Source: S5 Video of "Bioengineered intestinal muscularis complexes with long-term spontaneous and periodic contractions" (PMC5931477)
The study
The authors isolate cells from the smooth muscle layers of the small intestine of 3 to 7-day-old mice (a mixed population called IMC, which can include smooth muscle cells, enteric neurons, glia and interstitial cells of Cajal). They grow them in a serum-free "muscularis medium" and examine their contractile behaviour and cell types.

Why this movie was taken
IMC were usually plated unfiltered. Here the cell suspension was passed through a 70 µm nylon filter before seeding, to test whether filtering matters. The standard protocol is 2 days in serum medium, then muscularis medium; this culture is at 21 days. Single panel, apparently phase contrast (grey, no fluorescent marker); the paper uses phase contrast for non-GFP cells, but the caption does not state the mode or mouse line. No stimulus or drug is mentioned. Real time, 40x magnification, room temperature (22 to 25°C). No clock or scale bar; the methods give a field of about 3.7 mm² for 40x videos.

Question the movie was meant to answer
Do cultures from filtered cells show any movement without stimulation, and if so, where and with what timing?

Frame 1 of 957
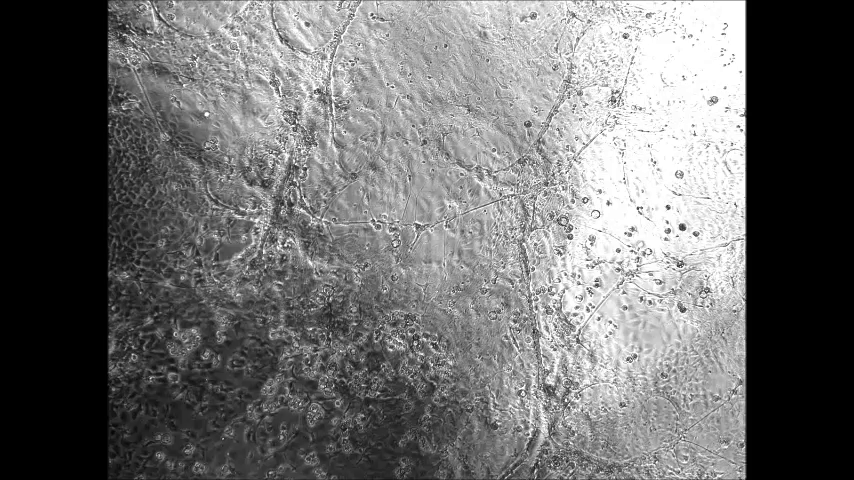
After three weeks, muscularis cells that passed a 70 µm filter have rebuilt a layered tissue. A near-continuous sheet of flattened cells carries thick cellular cords that converge on dense nodes, with thin taut strands running between them. The nodes and strands resemble ganglia joined by nerve and glial bundles, though some cords could be aligned smooth muscle; without markers, phase contrast cannot separate them. Toward the lower left the sheet gives way to cobblestone-like cells and clusters of rounded, granular cells, perhaps dying or loosely attached. Because the filter should have held back large tissue fragments, this network probably assembled in the dish from single cells and small clumps.

In intact gut, interstitial cells of Cajal generate slow waves through calcium-activated chloride channels. The depolarisation spreads through gap junctions to smooth muscle, opens L-type calcium channels, and calcium-calmodulin activates myosin light chain kinase, so the muscle shortens; enteric neurons adjust its strength and timing. The test is whether the filtered cells restore enough of this circuit to contract unprompted, even at room temperature, which slows pacemaking.

One frame cannot show contraction. The long, straight strands suggest mechanical links under tension, so a contracting patch should tug on its neighbours.

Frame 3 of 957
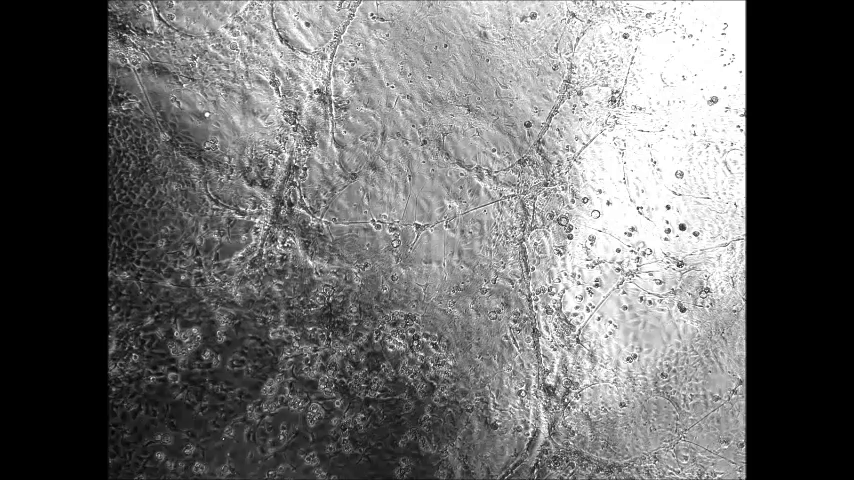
The muscularis culture is probably at the very start of a contraction. Tissue below the left-hand node has crept a couple of micrometres toward it, and tissue above and below the right-hand node has begun to converge on it by a similar amount. The sheet between the nodes, the long strand across it and the free cells beyond the right-hand cord do not shift at all, so this is local movement and not a nudge of the dish.

Two frames of a real-time recording probably cover well under a tenth of a second. Smooth muscle shortens slowly, because calcium must first activate myosin light chain kinase and myosin must then be phosphorylated before cross-bridges cycle, so a first step this small is what an early contraction would look like. In mouse small intestine, slow waves drive contractions at roughly 40 per minute in vivo (PMC7817771), and pacing should be slower in the cold. One small step cannot yet separate a true contraction from a flicker; it does suggest that two separate sites may be active, and frame 1 serves as a nearly relaxed reference for both.

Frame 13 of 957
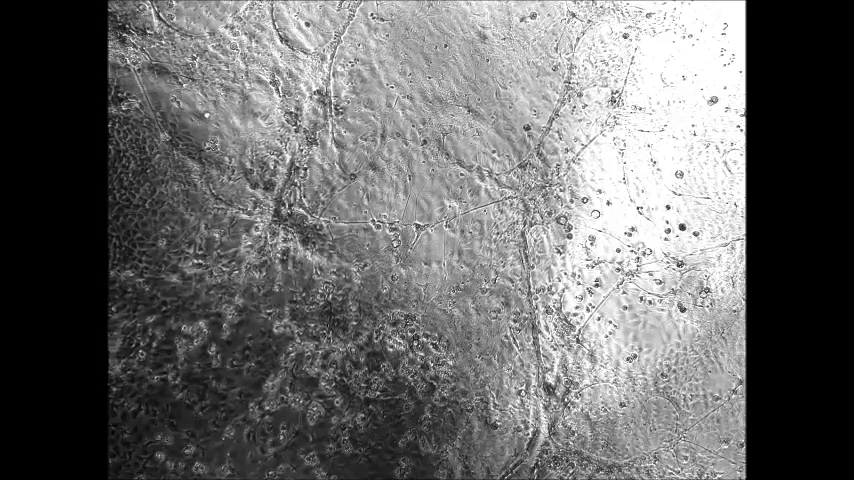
The filtered culture now contracts unprompted, and it does so at both nodes almost together. The legs fanning out below the left-hand node draw up toward it, and the cobblestone sheet and rounded-cell clusters beyond are carried the same way, by roughly 25 µm if the frame spans the stated field. At the right-hand node the cord and sheet above and the cord below close in on the node from opposite sides, together by a similar amount. Convergence from both sides marks the right-hand node as a contractile site in its own right, because a pull from the left would shift both flanks the same way.

The sheet between the nodes and the free cells beyond the right-hand cord stay still, so a whole-dish shift is excluded and the long connecting strand carries little force between the sites. The tissue beside the lower right-hand cord is almost still as well.

Smooth muscle around each node probably received a calcium rise and engaged myosin, while rounded cells were carried passively. The nodes themselves could be ganglia being pulled. Filtering therefore did not abolish contractility. Near-simultaneous onset could mean electrical coupling or chance, and one shortening cannot show whether interstitial cells of Cajal, neurons or the muscle itself triggered it, or whether it is rhythmic.

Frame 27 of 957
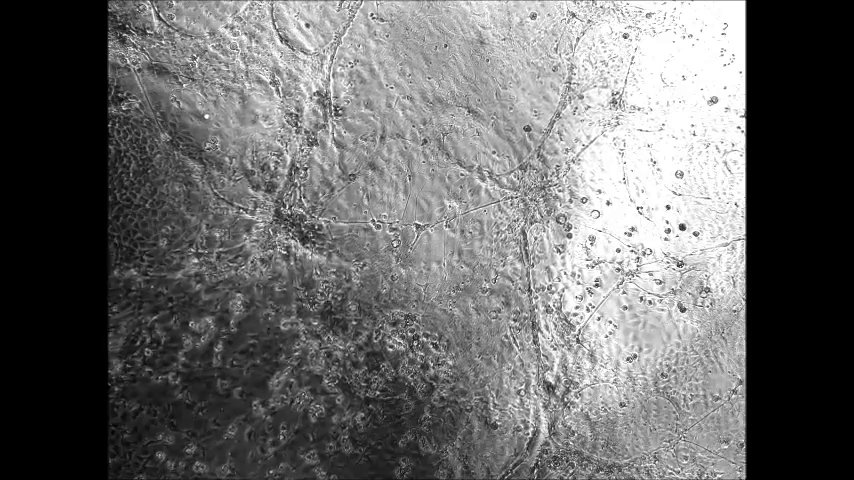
The contractions at both nodes deepen a little further and reach their peak. Tissue fanning out below the left-hand node draws in, leaving the node denser with a tighter lower border, and nearby clusters of rounded cells ride up toward it, for a total shortening of about 40 µm from the start. At the right-hand node the two flanks close in slightly more and then stop. Most of the travel comes early, and the last part of the interval is nearly a plateau at both sites.

Displacement around each node fades with distance: the sheet between them, the free cells and the bottom edge move little or not at all. Each node therefore probably sits at or beside its own contractile focus, with the surrounding sheet stretching passively to absorb the pull.

The further shortening could come from continued calcium entry during a depolarised plateau, from neighbouring muscle recruited through gap junctions, or simply from myosin activation lagging behind calcium. The hold suggests that force now balances the sheet's elastic resistance; relaxation would require calcium removal and myosin phosphatase. Both sites peak within a few frames of each other, but one contraction cannot show whether they are coupled or rhythmic.

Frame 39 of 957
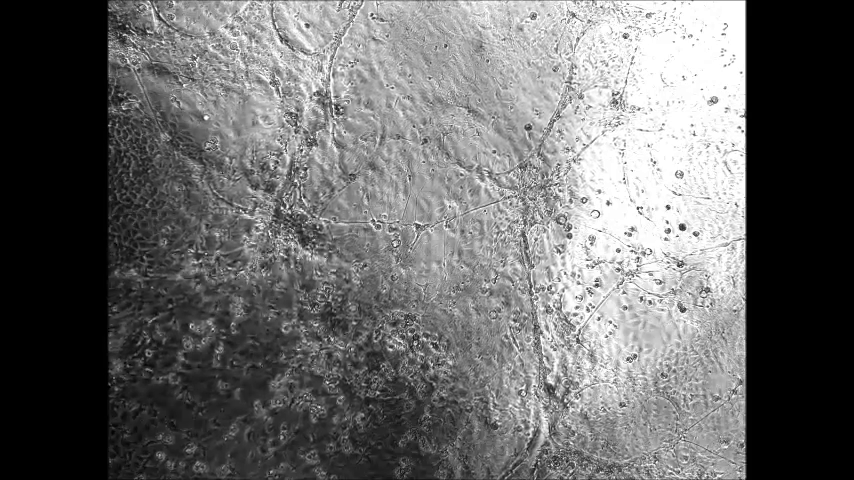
The muscle at both nodes holds its contraction through most of this interval and then begins to let go. Around the left-hand node the legs stay drawn in and the rounded-cell clusters stay pulled up until the last few frames, when they settle back by about a quarter of the distance they had travelled. The tissue above and below the right-hand node starts to move apart at nearly the same time, while the sheet between the nodes and the free cells remain still.

The hold requires force to continue while the stretched sheet pulls back. Residual calcium could keep myosin phosphorylated, or attached cross-bridges could detach slowly after calcium falls; room temperature would slow both calcium removal and myosin phosphatase. The first lengthening then suggests that dephosphorylation has begun to outpace activation. Because it runs opposite to the contraction and along the same lines, elastic recoil of the sheet explains it better than a new pull from elsewhere. The close match between the two nodes, in rise, hold and release, favours a shared trigger for this one event, though coincidence is not excluded.

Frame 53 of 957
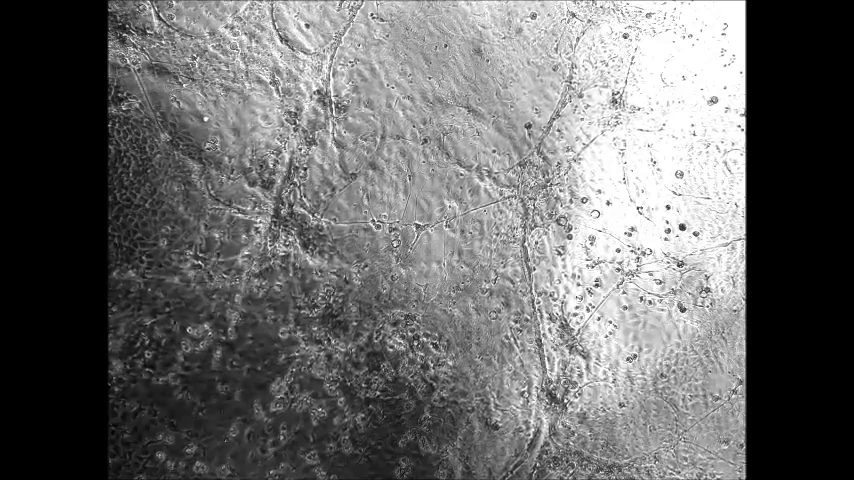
The muscle around the left-hand node relaxes almost completely. The compact node loosens, its lower border opens back into separate legs, and the rounded-cell clusters below settle away from it at a fairly even pace, slowing only near the end. The right-hand node relaxes in step, its upper and lower flanks moving apart again. This reversal shows that both contractions were reversible and not lasting rearrangements, although some rounded cells have not returned to their exact starting places.

Underneath, calcium is probably being pumped back into stores and out of the cells. Myosin phosphatase can then outpace the kinase, cross-bridges let go, and the stretched sheet recoils.

While both nodes lengthen, a third site does the opposite: tissue in the strip beside the lower right-hand cord gathers into a dense oblique band and the knot below it is displaced, with free cells a short way off staying put. Gathering from several directions points to active shortening of that strip more than to passive release of the node above. The culture thus contains contractile patches that need not fire together. Only further contractions can test rhythm.

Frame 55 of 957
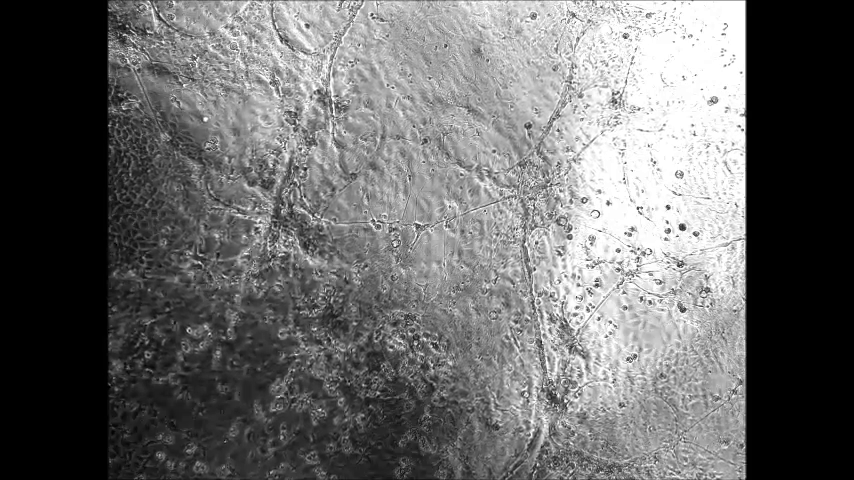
The muscle around the left-hand node has almost finished relaxing. Over this short interval the legs below it stay separated and the rounded-cell clusters drift only another micrometre or two away, while the strand running toward the right-hand node keeps its line.

This fits a decaying recoil. As myosin is dephosphorylated and the last cross-bridges detach, the stretched sheet has less stored tension to drive lengthening, so movement tails off. Two frames are too brief to show whether the muscle has reached its resting length or still holds some tone.

The right-hand node is close to its fully relaxed position. The strip beside the lower right-hand cord still creeps inward by a similar small step, continuing the shortening that began in the last interval while the left-hand muscle lengthens. No new contraction begins at either node, so their rhythm remains untested.

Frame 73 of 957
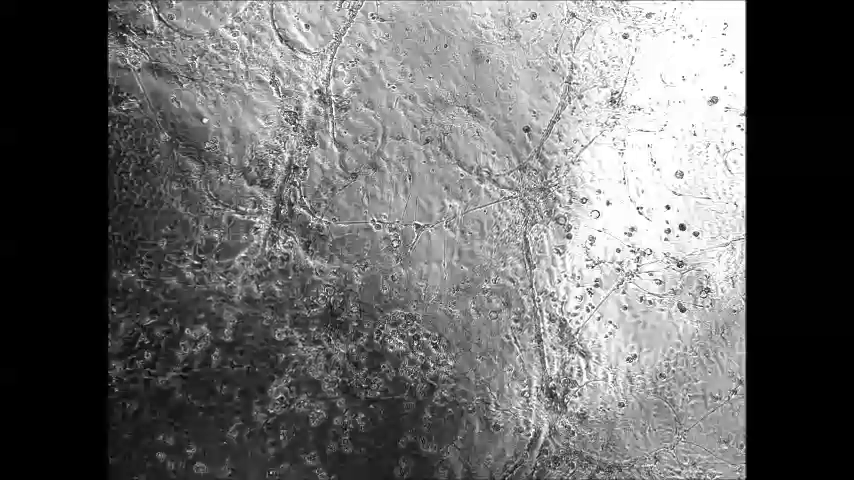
The right-hand node now contracts a second time while the left-hand node rests. The cord and sheet above it and the cord below it converge again and recover most of the shortening seen in the first contraction, so spontaneous activity in this culture repeats. The muscle around the left-hand node only finishes relaxing: its legs stay spread, the rounded-cell clusters barely move, and no new pull begins until perhaps the last frames.

The two nodes, which shortened together at first, are therefore out of step. That weakens a shared trigger: the right-hand node probably has its own pacemaker or its own excitable muscle, with at most weak gap-junction coupling to the left. Passive transfer cannot explain it, because the left-hand tissue is still and the sheet between them hardly moves.

The strip beside the lower right-hand cord reaches its densest state in mid-interval and is starting to loosen at the end, on yet another schedule.

In the resting left-hand muscle the membrane is probably repolarised and calcium stores are refilling. The cobblestone cells lose their crisp outlines abruptly without moving, which is compression and not a change in cell shape.

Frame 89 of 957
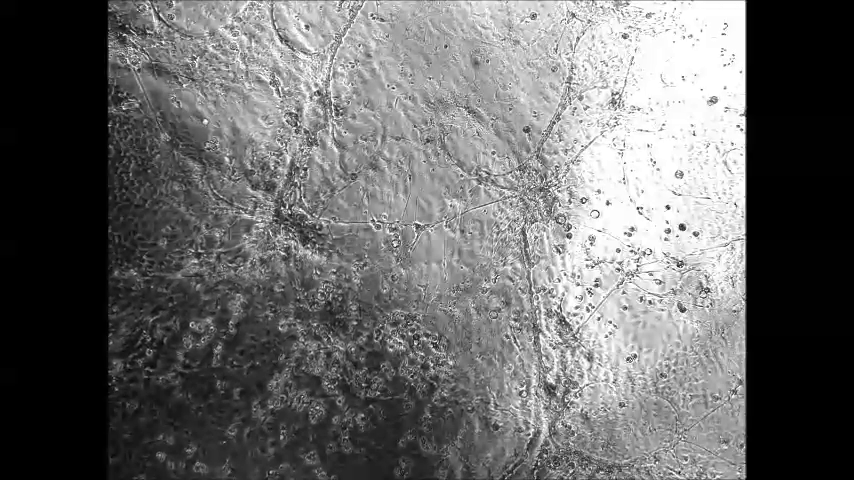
The muscle around the left-hand node contracts a second time, so this focus also repeats without stimulation. Its spread legs are drawn up quickly from the start of the interval and the node's lower end compacts into a dense oblique band; shortening then slows as it nears its peak. The rounded-cell clusters below again ride toward the node, while free cells beside the right-hand cord stay put. The same focus and pull direction suggest that the same muscle group is reactivated.

The two left-hand onsets lie roughly 72 frames apart, about 2.4 seconds if this file plays at the usual 30 frames per second. One interval cannot establish regularity. The quiet gap probably let the membrane repolarise and calcium stores refill before another depolarisation opened L-type channels. Slow waves from interstitial cells of Cajal would fit, but so would bursts from enteric neurons or spontaneous muscle excitation.

The right-hand node is already near the peak of its own second contraction, ahead of the left, and the strip beside the lower right-hand cord loosens as the left-hand muscle shortens. Opposite motion at the same moment is hard to explain by passive pulling from one focus.

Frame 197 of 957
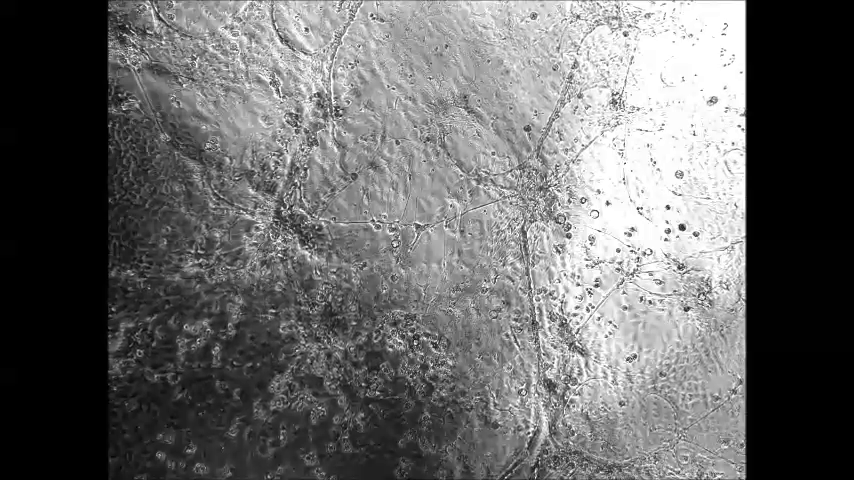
The muscle around the left-hand node keeps contracting and relaxing without stimulation, so the activity is sustained. It peaks near frames 103 and 163, relaxing almost fully in between, and is shortening again at the end. Before this last rise the legs reopened only about halfway, with no rest, so the new contraction probably caught the muscle before calcium had been fully cleared. The latest onsets are close to 50 frames apart, against about 72 for the first pair, so the pace has quickened.

The right-hand node also keeps cycling, peaking near frames 143 and 183, and its lead over the left keeps changing. Three other sites are now active. The strip beside the lower right-hand cord stayed loose for most of the interval and gathers again late. A clump at the far right, near the strand, draws in from about frame 130. Tissue at the top of the upper right-hand cord tightens from about frame 175. Free cells between these sites stay fixed.

So the culture is a mosaic of contractile patches with different timing. Slow waves from separate small groups of interstitial cells of Cajal could pace them, but intrinsic muscle excitation or neuronal bursts remain possible.

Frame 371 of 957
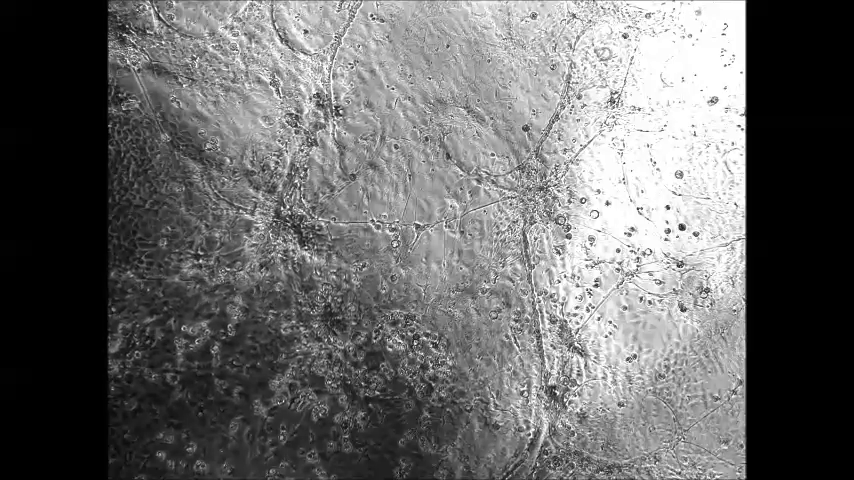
The muscle around the left-hand node is still cycling at the same focus, now at its quickest. It peaks near frames 215, 259, 307 and 361, so intervals run from 44 to 54 frames, and it is relaxing again at the end. In the fastest of these cycles the legs reopen only partly before they are drawn up again, keeping more than half of their shortening at one point; fuller relaxation returns as the interval lengthens. Residual calcium or still-phosphorylated myosin could leave this tone, as in partly fused contractions. The sheet survives repeated pulling without tearing or lasting collapse.

The right-hand node keeps a slower pace, peaking near frames 247, 311 and 365, so its timing relative to the left continues to slip. The strip beside the lower right-hand cord, after loosening, contracts again and is dense at the end. Tissue at the top of the upper right-hand cord twitches twice more, near frames 239 and 291, and then slackens, while the far-right clump loosens and stays quiet.

The repeating cycles favour local pacemakers with their own recovery time. In whole mouse intestine, contractions at the slow-wave rate of interstitial cells of Cajal survive block of nerve firing (PMC7817771), but self-exciting muscle is not excluded here. A ring-like structure sinking slowly past the upper right-hand cord is probably a loose floating cell.

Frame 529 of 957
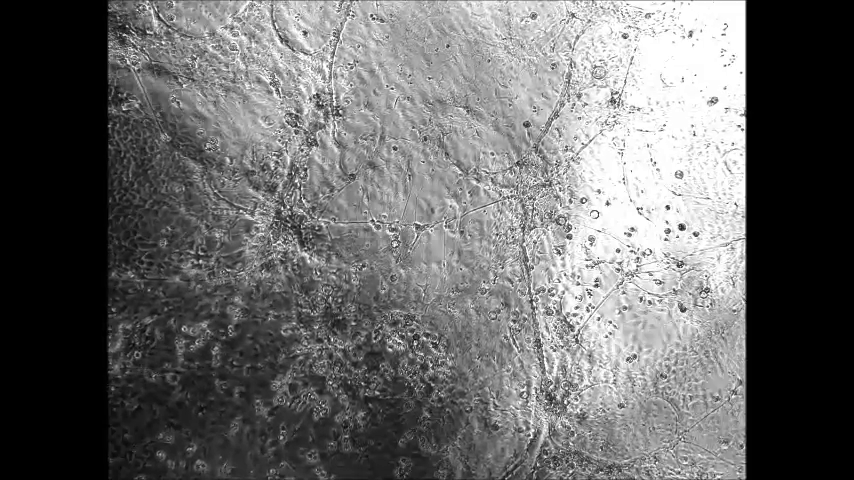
The muscle around the left-hand node keeps cycling at the same focus, peaking near frames 419, 473 and 517 and relaxing again at the end. Intervals of 58, 54 and 44 frames show a pace that wanders around 50 and is not fixed. The legs and rounded-cell clusters travel somewhat less per beat than in the first contractions, partly because the muscle does not always lengthen fully between beats. A pacemaker whose recovery time varies, probably interstitial cells of Cajal, would fit, although self-exciting muscle remains possible.

The right-hand node contracts near frames 431 and 497, at longer intervals, and is fully relaxed at the end. The dense strip beside the lower right-hand cord opened early in the interval and has stayed open through several node contractions, while the knot below it is now compact. Neighbouring right-hand patches can therefore be in opposite states, which argues against both slow remodelling and a single shared pull. Tissue at the top of the upper right-hand cord tightens once, near frame 420. All this suggests separately driven patches with weak electrical coupling at most.

The ring-like structure lies lower again, with nearby free cells almost fixed, as expected of a loose cell drifting.

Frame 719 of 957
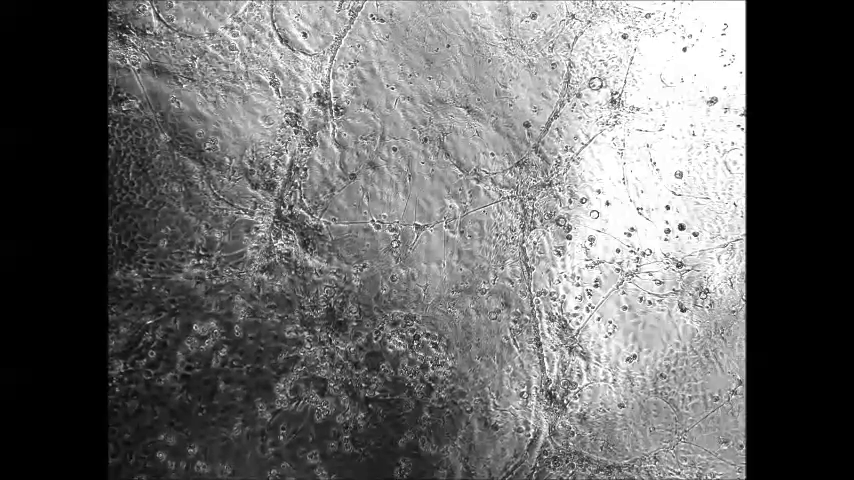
The muscle around the left-hand node is still contracting and relaxing at the same focus, with peaks near frames 571, 621 and 679 and a new shortening well under way at the end. Intervals have lengthened slightly to 50 to 58 frames, and the legs reopen more fully between beats than in the fastest cycles, as expected if calcium clearance has more time. This still fits pacing by interstitial cells of Cajal, or self-exciting muscle.

The right-hand node contracts three times, near frames 565, 629 and 693. The strip beside the lower right-hand cord, open at frame 529, gathered and released once around frame 600 and is gathering again at the end, so a separate contractile patch explains it better than slow remodelling. The clump at the far right also draws in once, from about frame 570, after a long silence. These two patches fire less often than the nodes, so they are probably paced separately or follow only some of the nodes' signals.

Some rounded cells at the sheet's lower left have changed arrangement and do not return during the cycles. Repeated tugging may have displaced weakly attached cells, while the cord network itself remains intact. The ring-like structure has drifted farther down regardless of the beats.

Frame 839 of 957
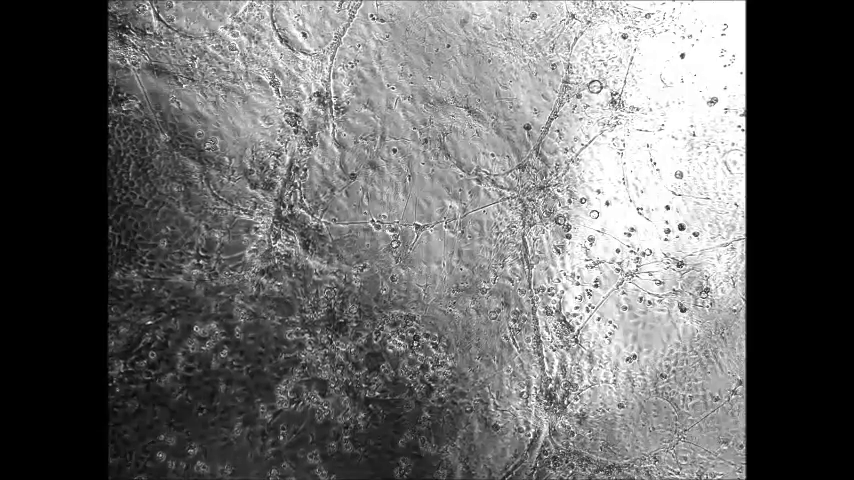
The muscle around the left-hand node beats twice more at the same focus, peaking near frames 735 and 799, and is just starting to shorten again at the end. Its legs draw up into a compact band and hold briefly, then reopen fully, as calcium entry and myosin activation alternate with calcium removal and dephosphorylation. The cords and node keep their layout, so the tissue still recovers elastically.

The interval has lengthened to about 60 to 64 frames, and the muscle is early in shortening at both ends of this interval because almost exactly two such cycles fit between them. The travel per beat is smaller than in the first contractions but steady. Slowing of this kind would suit slow waves from a small, weakly coupled group of interstitial cells of Cajal, but also self-exciting muscle or neuronal input.

The right-hand node slows further, with peaks near frames 757 and 831. The strip beside the lower right-hand cord completed its contraction near frame 737, then opened and is loose at the end, while the knot below it loosened and tightened again on its own schedule. Full reversal within about 50 frames supports separate contractile patches over remodelling. The ring-like structure has crept slightly lower, supporting drift.

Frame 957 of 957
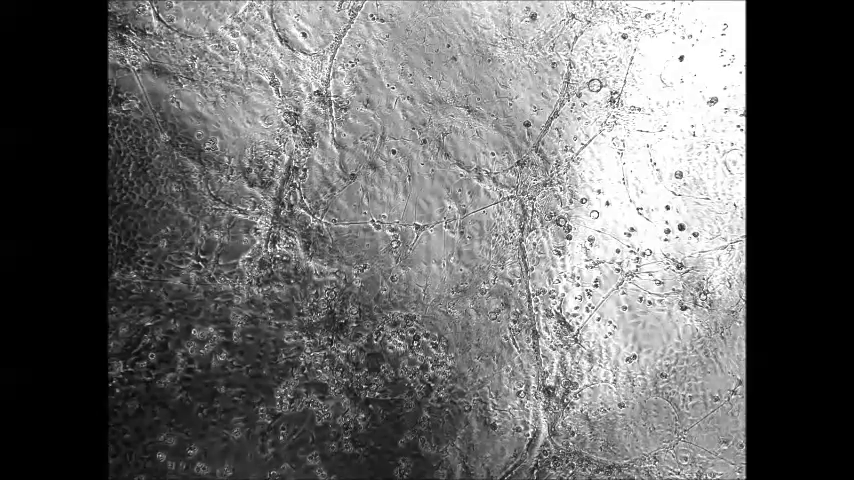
The left-hand node contracts fully once more, near frame 859, then relaxes and almost falls silent. Its legs end more spread than in recent rests, with the rounded-cell clusters settled lower, as expected when calcium is cleared and myosin dephosphorylated. Near frame 917, about when the next beat was due, the legs draw up by only a few micrometres and sink back. That could be a failed beat, in which the pacemaker fires but the muscle hardly responds, or a slight pull from elsewhere.

The rest of the culture is not silent. The right-hand node shortens again near frame 913. The strip beside the lower right-hand cord gathers near frame 903 and reopens, the knot below it loosens, and the far-right clump draws in from about frame 890 and is loosening at the end. Nearby free cells stay fixed. Strong activity on the right while the left nearly stops confirms that the patches are driven separately.

Filtering therefore left enough muscle and pacing capacity for repeated unprompted contractions, mostly 45 to 65 frames apart at the left node. Local pacemakers, perhaps interstitial cells of Cajal with weak gap-junction coupling, could drive the patches. Without calcium imaging or markers, self-exciting muscle and neuronal input remain possible.

